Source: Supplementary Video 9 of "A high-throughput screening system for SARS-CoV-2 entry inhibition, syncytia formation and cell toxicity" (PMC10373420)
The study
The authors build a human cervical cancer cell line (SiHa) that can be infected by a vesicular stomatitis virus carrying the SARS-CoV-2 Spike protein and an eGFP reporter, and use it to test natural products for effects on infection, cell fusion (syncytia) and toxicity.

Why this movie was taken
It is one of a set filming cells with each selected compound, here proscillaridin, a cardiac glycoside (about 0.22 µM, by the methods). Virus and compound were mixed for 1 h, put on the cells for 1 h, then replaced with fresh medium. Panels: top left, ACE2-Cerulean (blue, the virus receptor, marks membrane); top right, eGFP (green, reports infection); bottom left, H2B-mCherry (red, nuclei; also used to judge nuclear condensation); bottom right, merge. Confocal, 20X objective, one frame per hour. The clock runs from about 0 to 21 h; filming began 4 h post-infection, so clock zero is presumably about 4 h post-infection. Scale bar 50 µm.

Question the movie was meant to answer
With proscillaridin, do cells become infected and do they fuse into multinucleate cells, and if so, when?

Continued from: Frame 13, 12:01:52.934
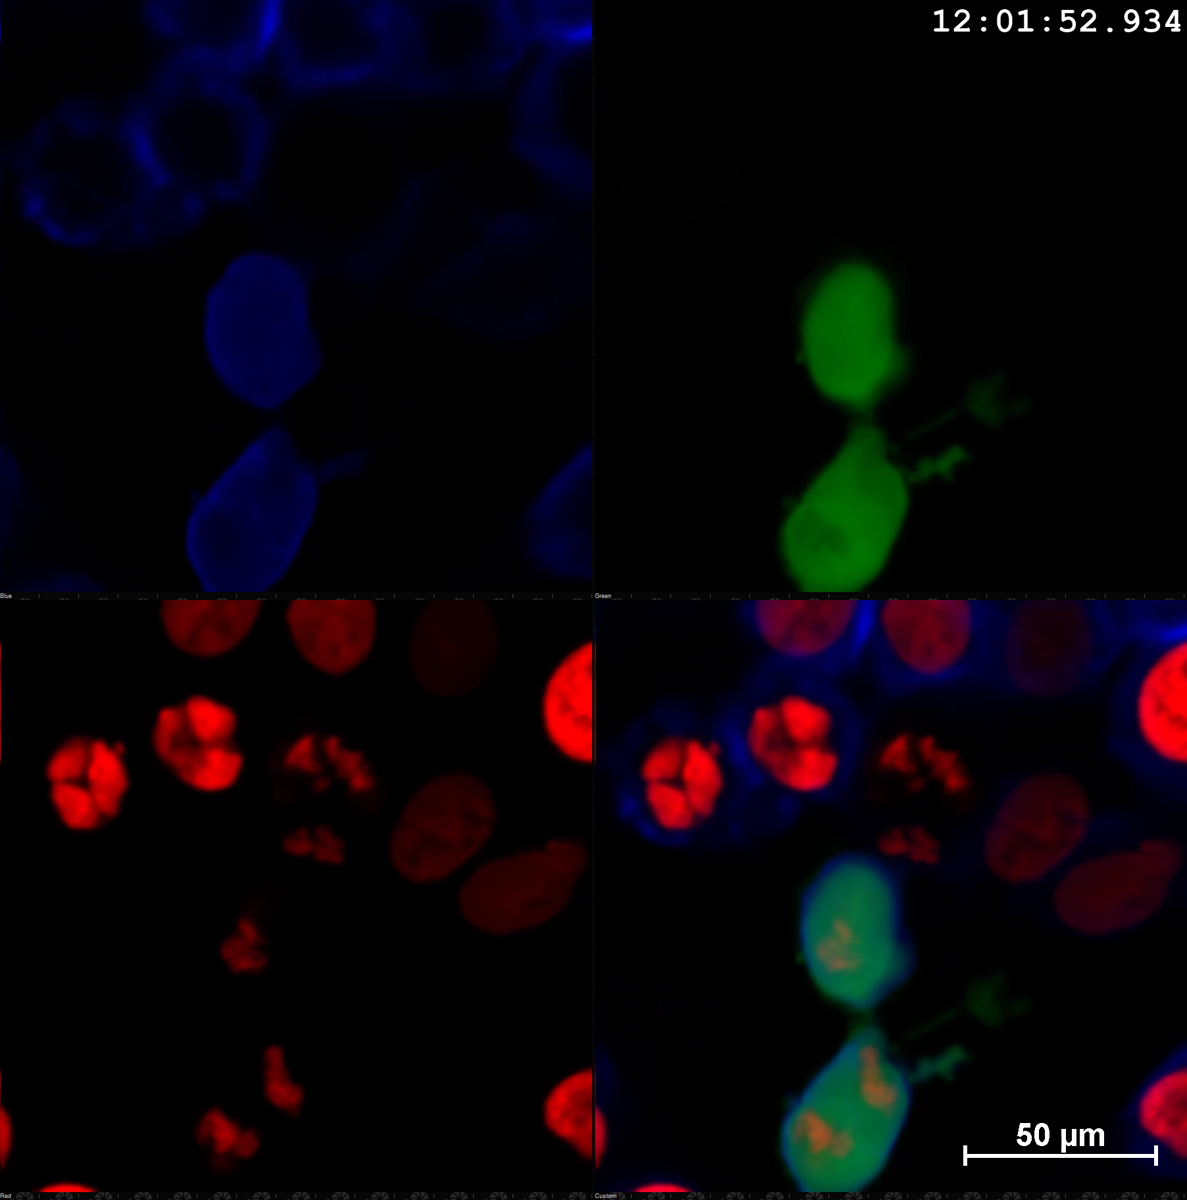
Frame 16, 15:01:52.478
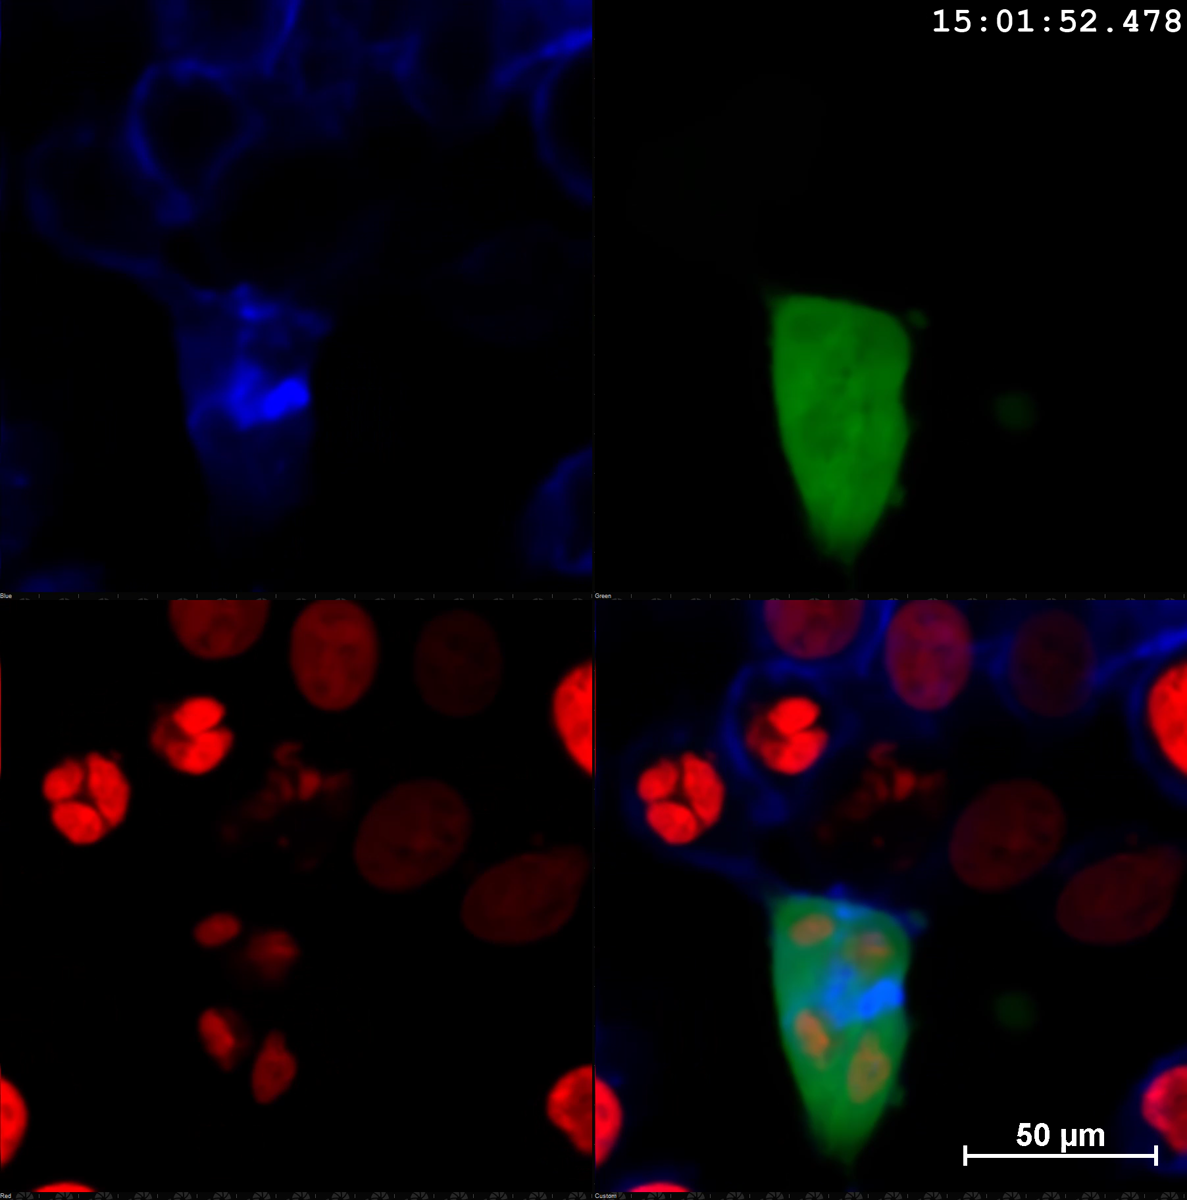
The infected daughters appear to merge into one four-nucleus cell between clock 14 and 15 h, about 18 to 19 h post-infection. They first rounded against each other across an ACE2-rich contact, then that constriction disappeared as they spread and eGFP became continuous. Regression of an incomplete cleavage or Spike-ACE2 fusion between the sisters could do this, and hourly frames cannot separate them; ACE2 crowded at the old junction could also hide a remaining membrane. A second chromatin mass appeared in the upper daughter, making two in each, so no neighbour's nucleus was gained. The earlier eGFP-filled protrusions have detached as small rounded bodies without H2B, and one persists beside the cell: shed cytoplasm, not a newly infected cell. ACE2 patches re-formed beside the nuclei, consistent with Golgi reassembly. The cell now seems to touch an ACE2-bearing neighbour, but eGFP has not spread into it.

The dividing neighbour without eGFP is failing to align: its chromosomes scattered, partly gathered at 14 h, then dispersed again, at least 5 h into mitosis. Mitotic delay without detectable infection strengthens drug or imaging stress as a cause; in other cells the glycoside bufalin produces this failure to align (PMC5862615). The upper-left daughters remain multilobed.

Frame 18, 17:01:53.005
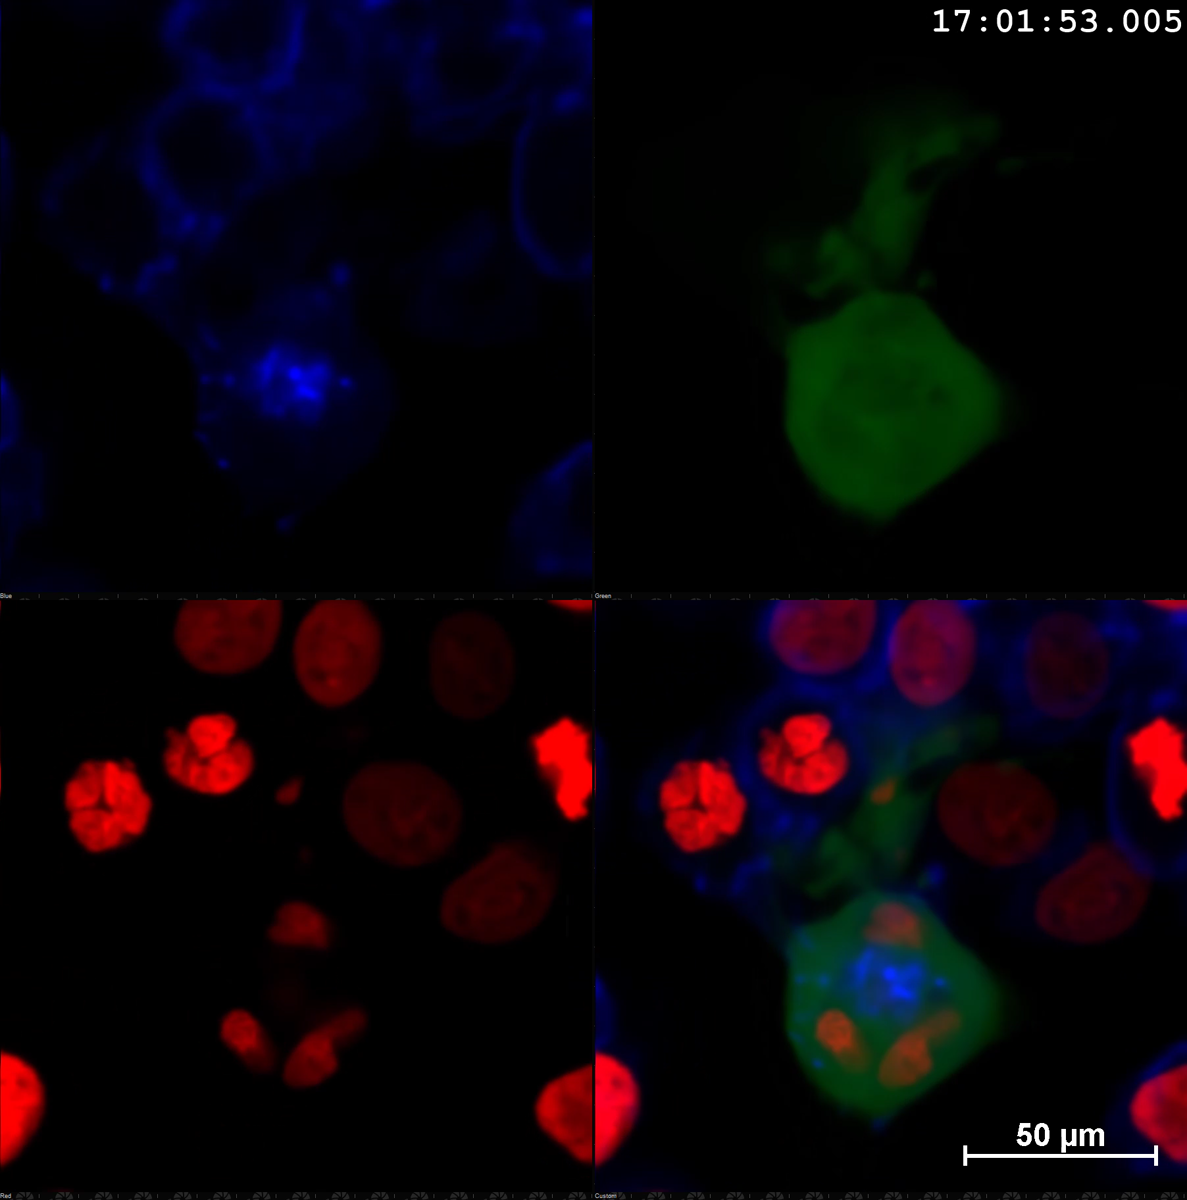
The infected cell has probably fused with the neighbour stalled in mitosis, between clock 16 and 17 h (about 20 to 21 h post-infection). Dim eGFP now fills an irregular territory where that neighbour lay, while eGFP in the main body falls by nearly half and the body broadens. Total eGFP falls only about 14% while its area grows by about two-thirds, as expected if existing protein were diluted into a newly shared cytoplasm. The extension is still dimmer than the body, so exchange is incomplete. Spreading over the site of a dying or detaching neighbour is the main alternative; that neighbour's ACE2 was very faint, and dark gaps between body and extension leave continuity uncertain. Its chromosomes, still scattered at 16 h, have mostly vanished from view, leaving small H2B fragments within the eGFP; whether others moved into the main body is unclear. Three nuclei are sharp there, around ACE2 that has broken from one broad patch into central clusters and peripheral puncta, suggesting endomembrane reorganisation.

The right-edge cell's chromatin has condensed into a plate-like mass inside an ACE2 rim, probably a new mitosis. The upper-left daughters' nuclei look coarser and still multilobed. They carry only a trace of eGFP, so they are not part of the fused cell.

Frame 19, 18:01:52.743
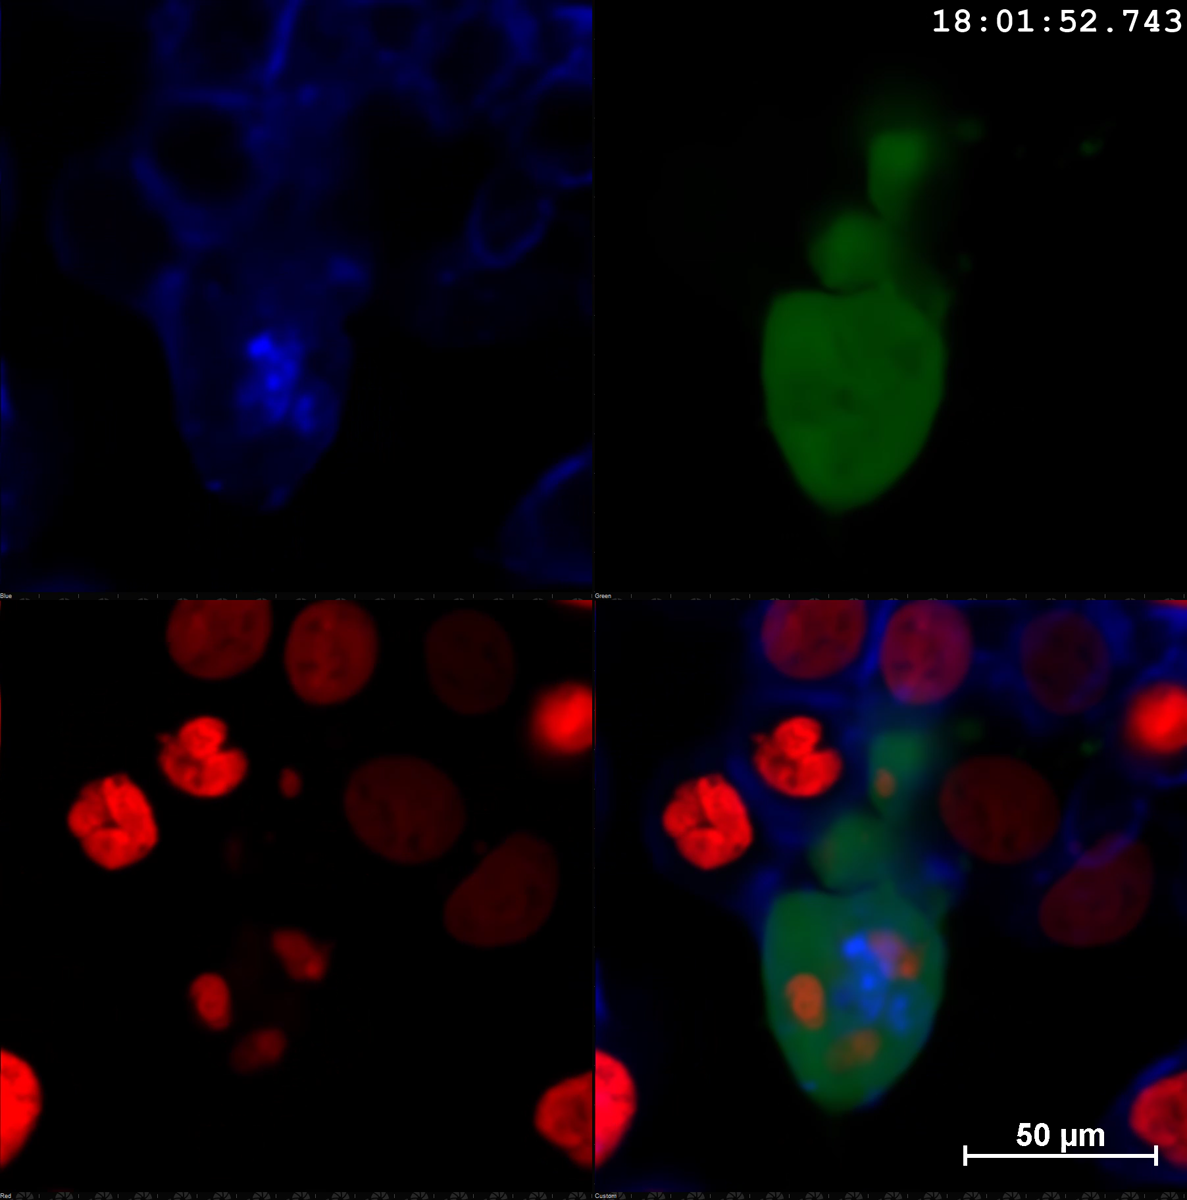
The fused territory is pulling together: the irregular eGFP-filled extension has retracted into two rounded lobes, and the main body has drawn in to a smooth, narrower outline. Cortical contraction with loss of adhesion would do this. The lobes' eGFP is now close to the main body's, which fits protein equilibrating through a shared cytoplasm, but rounding also thickens cytoplasm and brightens it. A dark cleft separates the nearer lobe from the body, with only a dim eGFP bridge beside it, so fusion with the stalled neighbour remains probable rather than proven. One small H2B body sits in the far lobe, resembling a micronucleus; most of that neighbour's chromatin is still unaccounted for.

Three nuclei remain visible in the main body, repositioned around elongated ACE2 clusters, with no clear gain. The right-edge mitotic cell's chromatin has become a blurred, rounded mass, probably out of focus, so its stage cannot be read. The upper-left daughters remain multilobed, with no more than a trace of eGFP.

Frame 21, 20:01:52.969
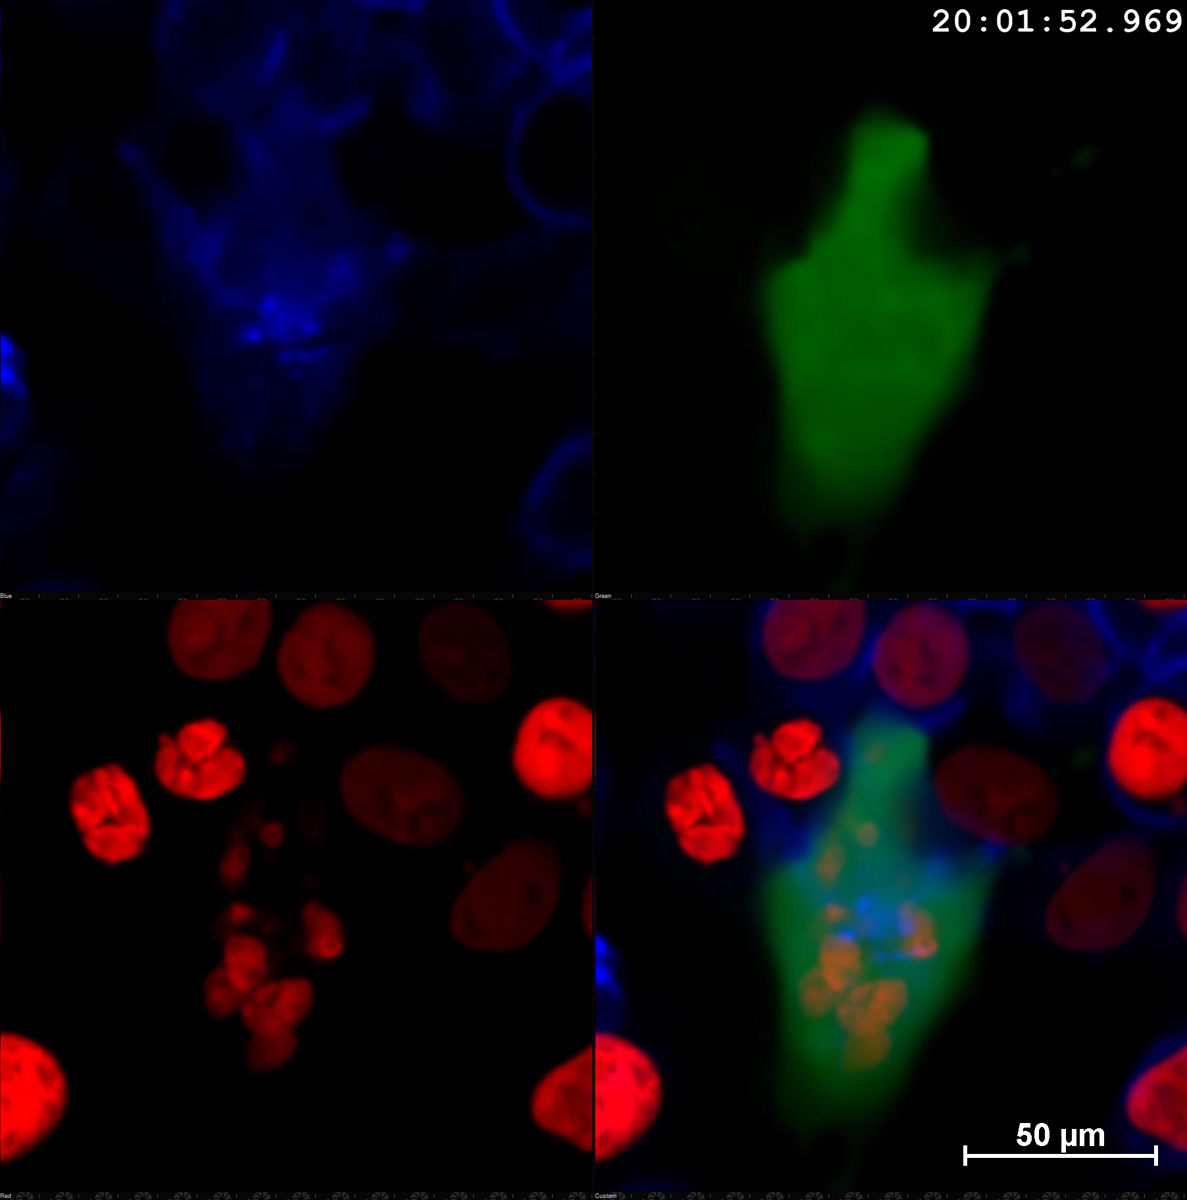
The infected cell now behaves as one syncytium, which strengthens the case for fusion with the stalled neighbour. By clock 19 h the cleft had gone and the lobes had joined the main body; by 20 h, about 24 h post-infection, eGFP is continuous and nearly even to the tip. It is also brighter, so expression probably continues. The rounding at 18 h was transient: the cell has spread again, with angular corners.

Several larger H2B bodies now cluster in the main body, with smaller ones trailing into the extension. H2B signal inside the eGFP territory has roughly doubled since 18 h while nearby nuclei changed little, so a gain of the neighbour's chromatin is plausible. The scattered chromosomes may have re-formed as micronuclei after slipping out of mitosis, although decondensing or refocusing of the infected cell's own nuclei could add to the signal and the count. ACE2 clusters lie among them, perhaps a shared Golgi or endosomal centre.

The right-edge cell has exited mitosis: its chromatin is a round interphase-like nucleus, with any sister possibly out of view. The upper-left daughters remain multilobed, and their trace of eGFP is far below the syncytium's, so no cytoplasm is openly shared and fusion is still local.

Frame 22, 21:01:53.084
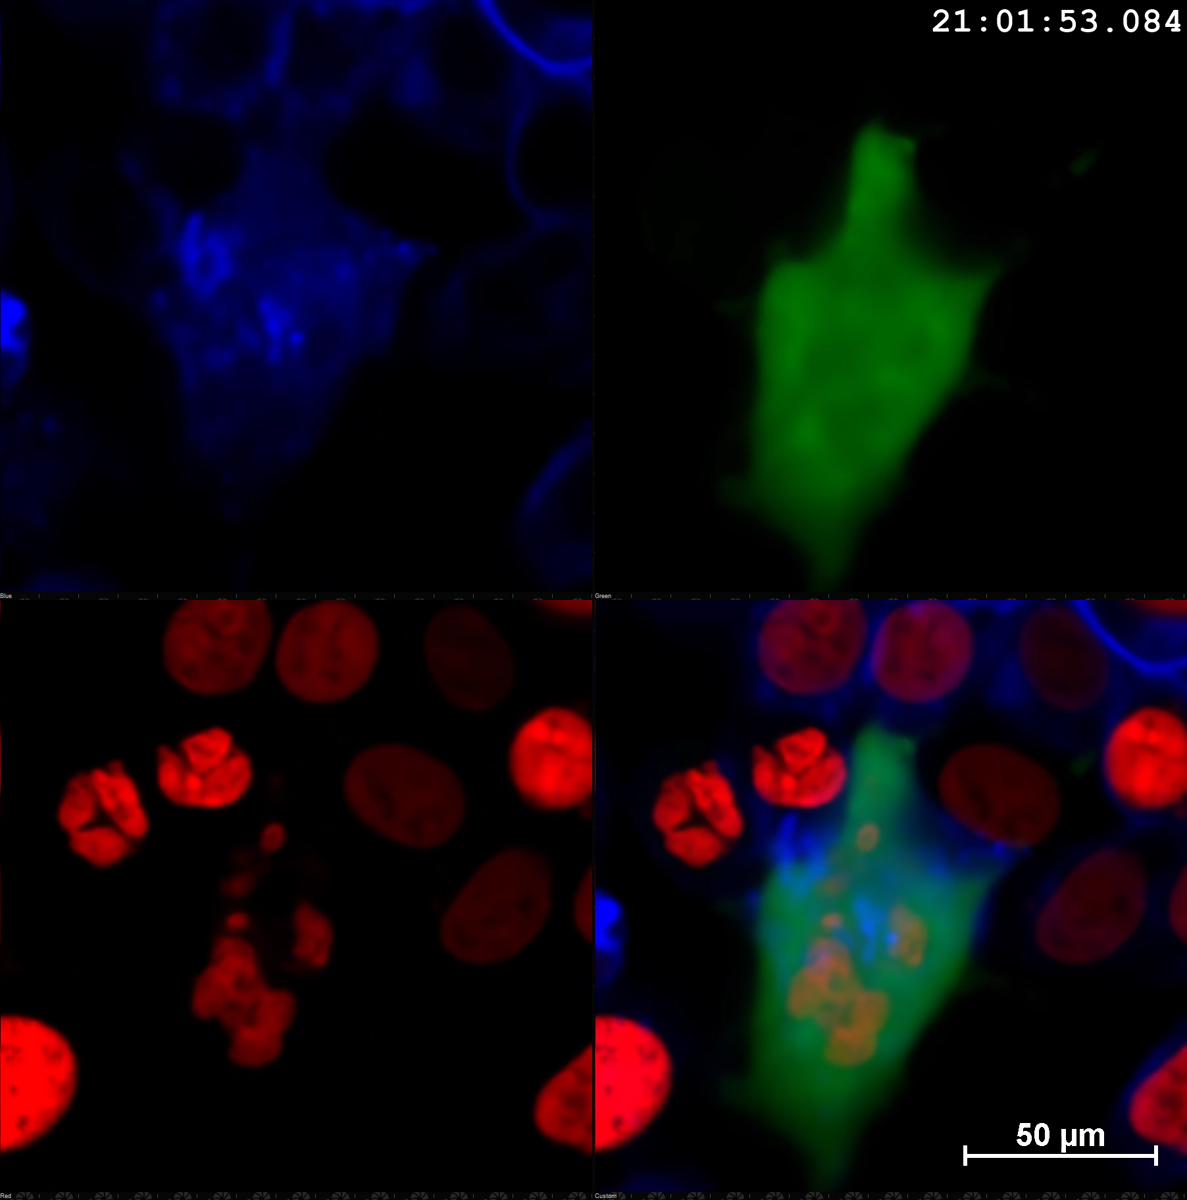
The syncytium is holding together and still making protein at about 25 h post-infection. eGFP stays continuous from the narrow extension into the main body and is roughly 10% brighter there than an hour ago; the cell is still spreading, with a longer basal point and fine protrusions, so it remains adherent. Its larger H2B bodies have packed into one lobed mass beside the central ACE2 cluster, with another nucleus across it. Microtubules probably draw nuclei and endomembranes together, as in other syncytia, but touching and merged nuclei cannot be told apart. The small trailing bodies persist, consistent with micronuclei.

ACE2 has concentrated further where the syncytium meets the upper-left daughters. Spike engagement could gather receptor there, though a neighbour's Golgi is possible. Those daughters carry only a trace of eGFP. In the farther one it has crept up since about 10 h, far more slowly than in the first infected cell, so it may be weak infection, autofluorescence or scattered light; open fusion would have brightened it much more. Their nuclear lobes have parted more deeply without shrinking into apoptotic globules.

Under proscillaridin, then, one clear infection began by about 7 h and probably recruited one neighbour at 20 to 21 h; this field alone cannot show inhibition.

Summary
VSV particles carrying Spike bind ACE2 on SiHa cells and deliver an RNA genome that makes eGFP in the cytoplasm. Spike reaching the cell surface can then fuse ACE2-bearing neighbours. No eGFP was detectable at clock 0 h (about 4 h post-infection). One cell showed faint eGFP by 3 h and brightened as it entered mitosis. It stayed delayed with condensed chromosomes for 6 to 7 h, then divided abnormally between 11 and 12 h, giving two joined bodies and three chromatin masses. These bodies apparently merged between 14 and 15 h. Between 16 and 17 h, dim eGFP filled the territory of an eGFP-negative neighbour stalled in mitosis, while main-body eGFP fell by nearly half. The extension retracted into lobes at 18 h, then eGFP became continuous by 20 h, with H2B bodies gathered around ACE2 clusters. Several cells without eGFP completed division in about two hours, so residual proscillaridin did not block mitosis generally, but two others stayed condensed for at least 5 h. Two daughters retained multilobed nuclei. No apoptotic nuclear fragmentation was clear by 21 h.

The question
The movie answers this partly. Infection is clear: one cell expresses eGFP from clock 3 h (about 7 h post-infection), strongly by 7 h. Proscillaridin therefore did not block every infection. A trace of eGFP in the upper-left daughters rose too slowly to call a second infection. A multinucleate infected cell is also clear, but it arose at least partly through failed division and re-merging of sisters (12 to 15 h). Fusion with a neighbour is probable at 16 to 17 h (about 20 to 21 h post-infection), supported by eGFP spread and dilution at 17 h, then continuous eGFP at 20 and 21 h; the cleft at 18 h and uncertain nuclear origins prevent proof. In the study's untreated infected movie, infected cells had already fused by clock 8 h. That fits delayed fusion with the drug, but one field of each, with few infected cells, cannot establish inhibition or delay.

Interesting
1. Mitosis was prolonged in the infected cell and in two eGFP-negative cells: one at the left edge (about 2 to 7 h) and the later fusion partner (10 to 16 h). Untreated cells in the companion movies, including an eGFP-positive one, divided within one to two hours. This favours the drug over infection alone; the glycoside bufalin arrests other human cancer cells in prometaphase (PMC5862615). The delay is certain; its cause is not. Film tubulin and a membrane marker every few minutes, with and without virus and drug; a fusion-dead Spike would separate cleavage regression from sister fusion.

2. The fusion partner was probably mitotic, and its chromosomes may have become the small H2B bodies in the syncytium, where H2B signal roughly doubled between 18 and 20 h. Shared cytoplasm could have forced mitotic exit, or slippage came first. Confidence is moderate for fusion, low for this order. Mix differently tagged H2B cells and film a cyclin B reporter with lamin staining.

3. Two daughters kept bright, multilobed nuclei for about 15 h after anaphase, whereas untreated, uninfected daughters became smooth within one to two hours. Some daughters in the field treated with scillaren A, a related glycoside, also kept compact, irregular nuclei for many hours. Faulty nuclear reassembly from drug exposure is therefore likely, though segregation errors remain possible. Compare frequencies across doses and vehicle, with lamin and DNA-damage staining.

